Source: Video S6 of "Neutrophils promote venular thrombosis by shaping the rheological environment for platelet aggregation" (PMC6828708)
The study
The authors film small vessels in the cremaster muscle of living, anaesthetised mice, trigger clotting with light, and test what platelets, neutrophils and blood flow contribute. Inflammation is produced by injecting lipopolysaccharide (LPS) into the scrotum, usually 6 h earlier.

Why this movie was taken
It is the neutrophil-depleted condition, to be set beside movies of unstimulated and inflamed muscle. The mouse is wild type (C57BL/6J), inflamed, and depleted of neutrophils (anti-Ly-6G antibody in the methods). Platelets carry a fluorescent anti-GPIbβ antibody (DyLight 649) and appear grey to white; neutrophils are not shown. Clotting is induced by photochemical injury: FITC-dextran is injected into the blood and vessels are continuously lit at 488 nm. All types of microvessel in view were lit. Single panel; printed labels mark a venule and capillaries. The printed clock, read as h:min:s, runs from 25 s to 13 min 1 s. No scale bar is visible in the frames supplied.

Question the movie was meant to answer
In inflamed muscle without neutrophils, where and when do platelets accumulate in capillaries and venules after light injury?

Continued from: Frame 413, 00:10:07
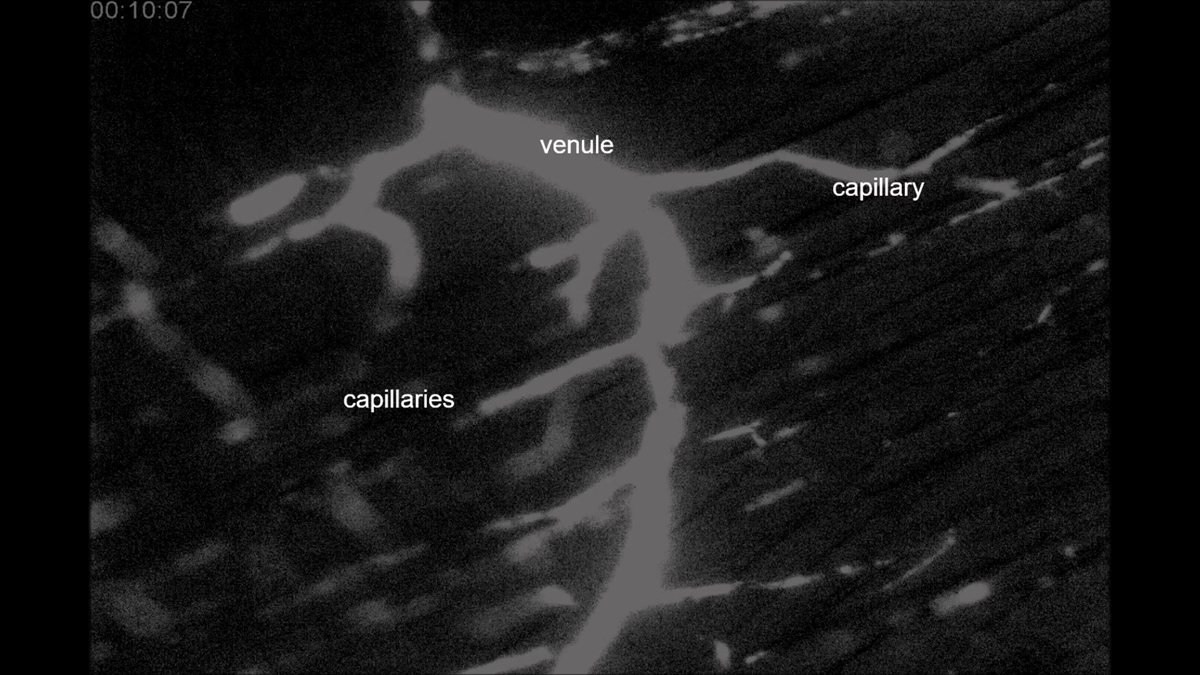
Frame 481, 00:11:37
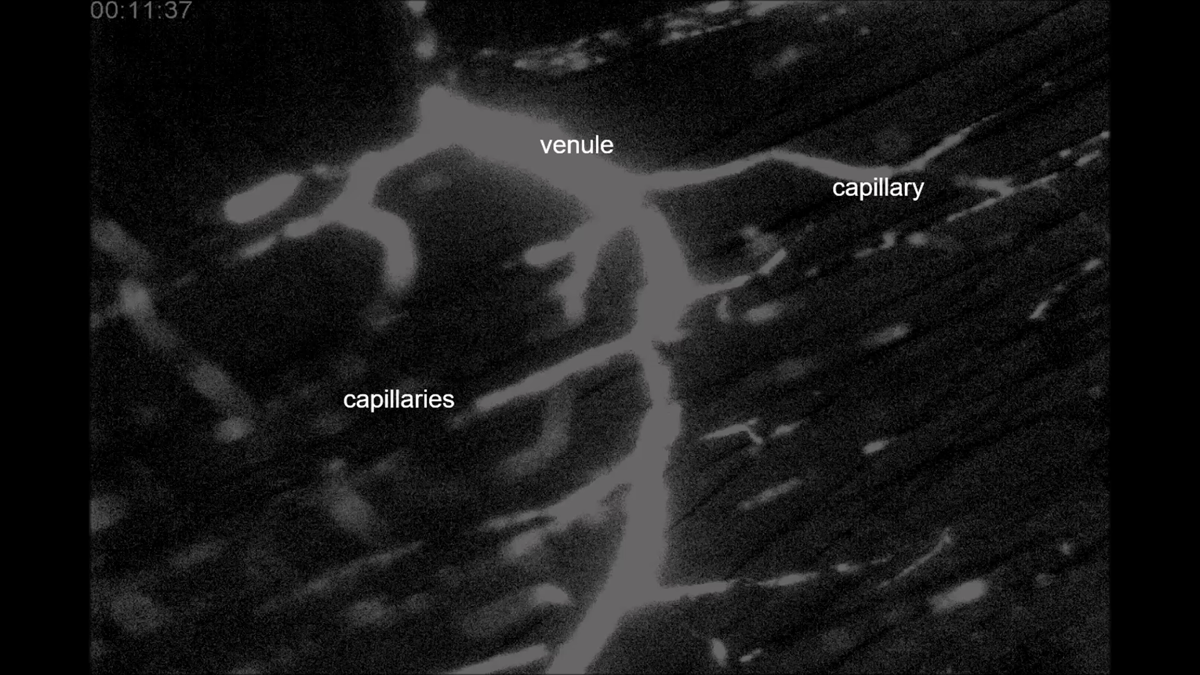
Platelet clotting is now almost confined to the capillaries between the muscle fibres, and it proceeds as separate small arrests rather than outgrowth from the venule. A compact deposit appears well away from the cast by 10:37 and stays put, so those platelets have lodged rather than passed through. Another rod forms in a neighbouring interfibre capillary by about 11:01. Close to the venule, a rounded deposit stretches toward it by 10:19 to 10:25, then by 10:31 divides into a comma-shaped mass nearer the venule and a rounded remainder; some platelets were probably carried on a short way and caught again. Beads also lengthen and begin to join in the more distant interfibre files.

This patchiness fits injury all along the lit capillaries, with slow, residual flow still bringing a few platelets to each site. Slight focus drift may sharpen some deposits, but the persistent new ones favour real arrest.

The venule cast and its tributary columns keep their layout, but the drain's wedge shrinks by nearly another tenth and the wedge at the newly clotted capillary's mouth slims slightly. Isolated deposits do not dim, so fading of the label is a weak explanation and contraction a likelier one. A stable cast does not prove complete occlusion, but platelet delivery to it has probably become very low.

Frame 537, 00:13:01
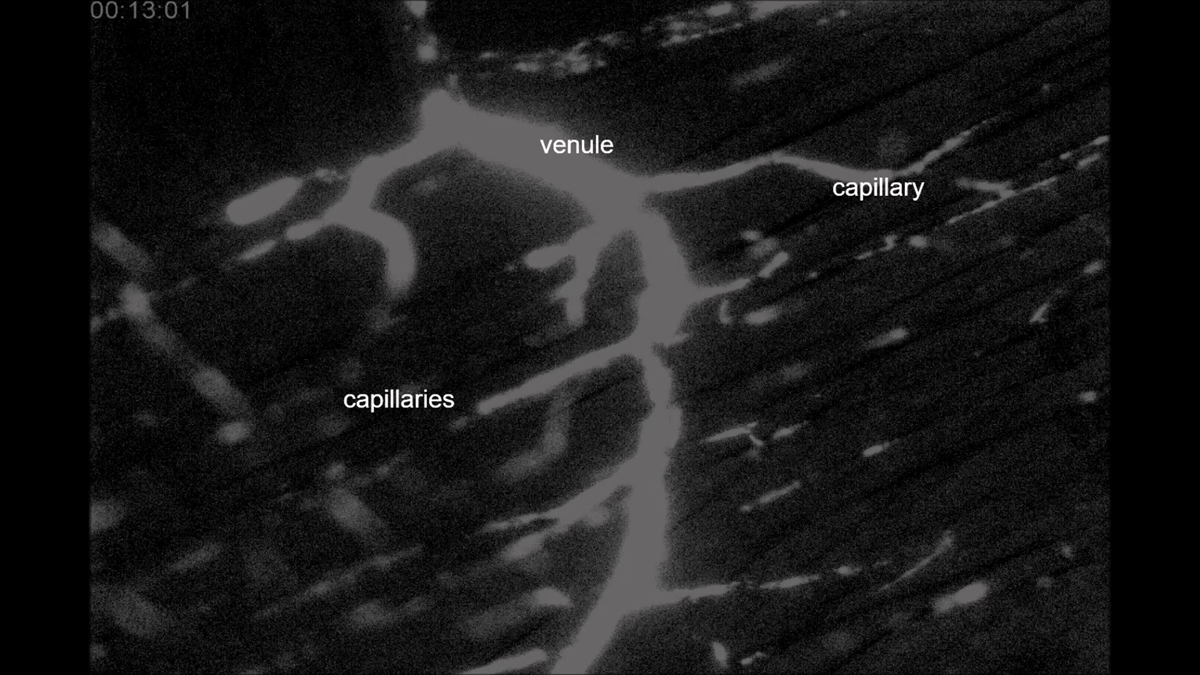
The platelet clots have nearly reached a steady state, and even the late capillary accumulation has slowed. The venule cast, its tributary columns and the connecting capillary's column keep their layout for another 84 s, with no tearing, reopening or regrowth into the drain. The cast does slim: its edge and the drain's wedge draw in by a few percent more, probably because the platelets contract with little new material arriving. Because the light stays on, injury probably continues, so the stall more likely reflects scarce platelet delivery than an end to the stimulus.

Most rods and beads between the muscle fibres persist in place, confirming arrest. Some look crisper together, which fits a slight focus shift better than growth. One faint deposit in a distant interfibre capillary gains platelets abruptly at 12:31 and stays put to the end, so it has lodged rather than passed, and a little blood still moves there.

Platelets thus clotted both vessel types: capillaries and venule from the first minute, the venule into a stable cast by about 5 to 7 min, then mainly capillaries. A normal neutrophil population was not required, but whether depletion changed the timing or extent needs the companion movies.

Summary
Intact endothelium normally keeps platelets from sticking. Here, LPS inflammation and light injury from FITC-dextran overcome that restraint, probably by exposing adhesive ligands such as von Willebrand factor. At 0:25 platelets already line some capillaries, and by 0:49 persistent deposits show arrest there, with strands running from capillary mouths along the venule wall. Wall thrombi then grow and largely merge by 2:55. Part of this mass is unstable: the bridge near the drain parts by 2:31 and regrows, then between 3:37 and 3:43 it tears again as the drain loses its platelet column and the venule its loose wall strands, probably by embolisation. Platelets complete a nearly continuous venule cast by 5:19, which is stable by about 7 min and later slims slowly. Accumulation moves to connecting capillaries and to capillaries between muscle fibres, where the first isolated thread lodges by 2:49 and deposits multiply after about 6:20. One of these capillaries clots toward the venule and joins the cast by 10:07. By 13:01 growth has nearly stopped, probably because little blood still delivers platelets.

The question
Without a normal neutrophil population, platelets accumulate in both capillaries and venule. Capillary deposits are present at 0:25 and confirmed as arrested at 0:49, when venule wall strands also appear. The venule is largely filled by 2:55, partly emptied at 3:43 and nearly continuous by 5:19; capillary clotting keeps spreading until about 11 min and nearly stalls by 13:01. The movie answers where and when clearly for this field, but only partly overall. It starts at 25 s, so the first site of arrest is unknown; signal saturation could hide remaining channels, and neither flow nor fibrin is shown. Depletion cannot be verified here. By 1:46 in the single companion movies, the inflamed venule with neutrophils carries large wall deposits while the main unstimulated venule is still almost clear. Wall wedges here by then look nearer the inflamed case, but the vessels differ in size. In a related light/dye model, LPS also enhanced venular thrombosis [PMC3401143], by a mechanism its authors' earlier paper, cited there, calls neutrophil-independent.

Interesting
1. The drain sheds its column within 6 s at 3:43, together with venule strands, and does not refill beyond the junction by 13:01. Blocked tributaries may have cut platelet supply afterwards, or a weakly anchored thrombus may have torn away under pressure. The loss is clear, the cause uncertain. Faster imaging with flow tracers and a fibrin label could separate these.

2. The vessel running beside the drain's junction never forms a solid cast. Its platelet patches stay in place once formed, so they are arrested, but their signal falls by about a third after 1:25. It may be an arteriole, where endothelial restraint or faster flow limits growth. The pattern is clear, its identity a guess. Flow direction and smooth-muscle actin staining would test it.

3. Platelet plugs shorten and plump, in the side capillary between 1:07 and 1:13 and a tributary between 4:31 and 4:43, each with its upstream end moving downstream. Pressure may push them, or platelet contraction may compact them; the late, slow slimming of the cast fits contraction better. Confidence is low to moderate. Myosin IIA-deficient platelets should still show pressure-driven displacement, but less contraction.

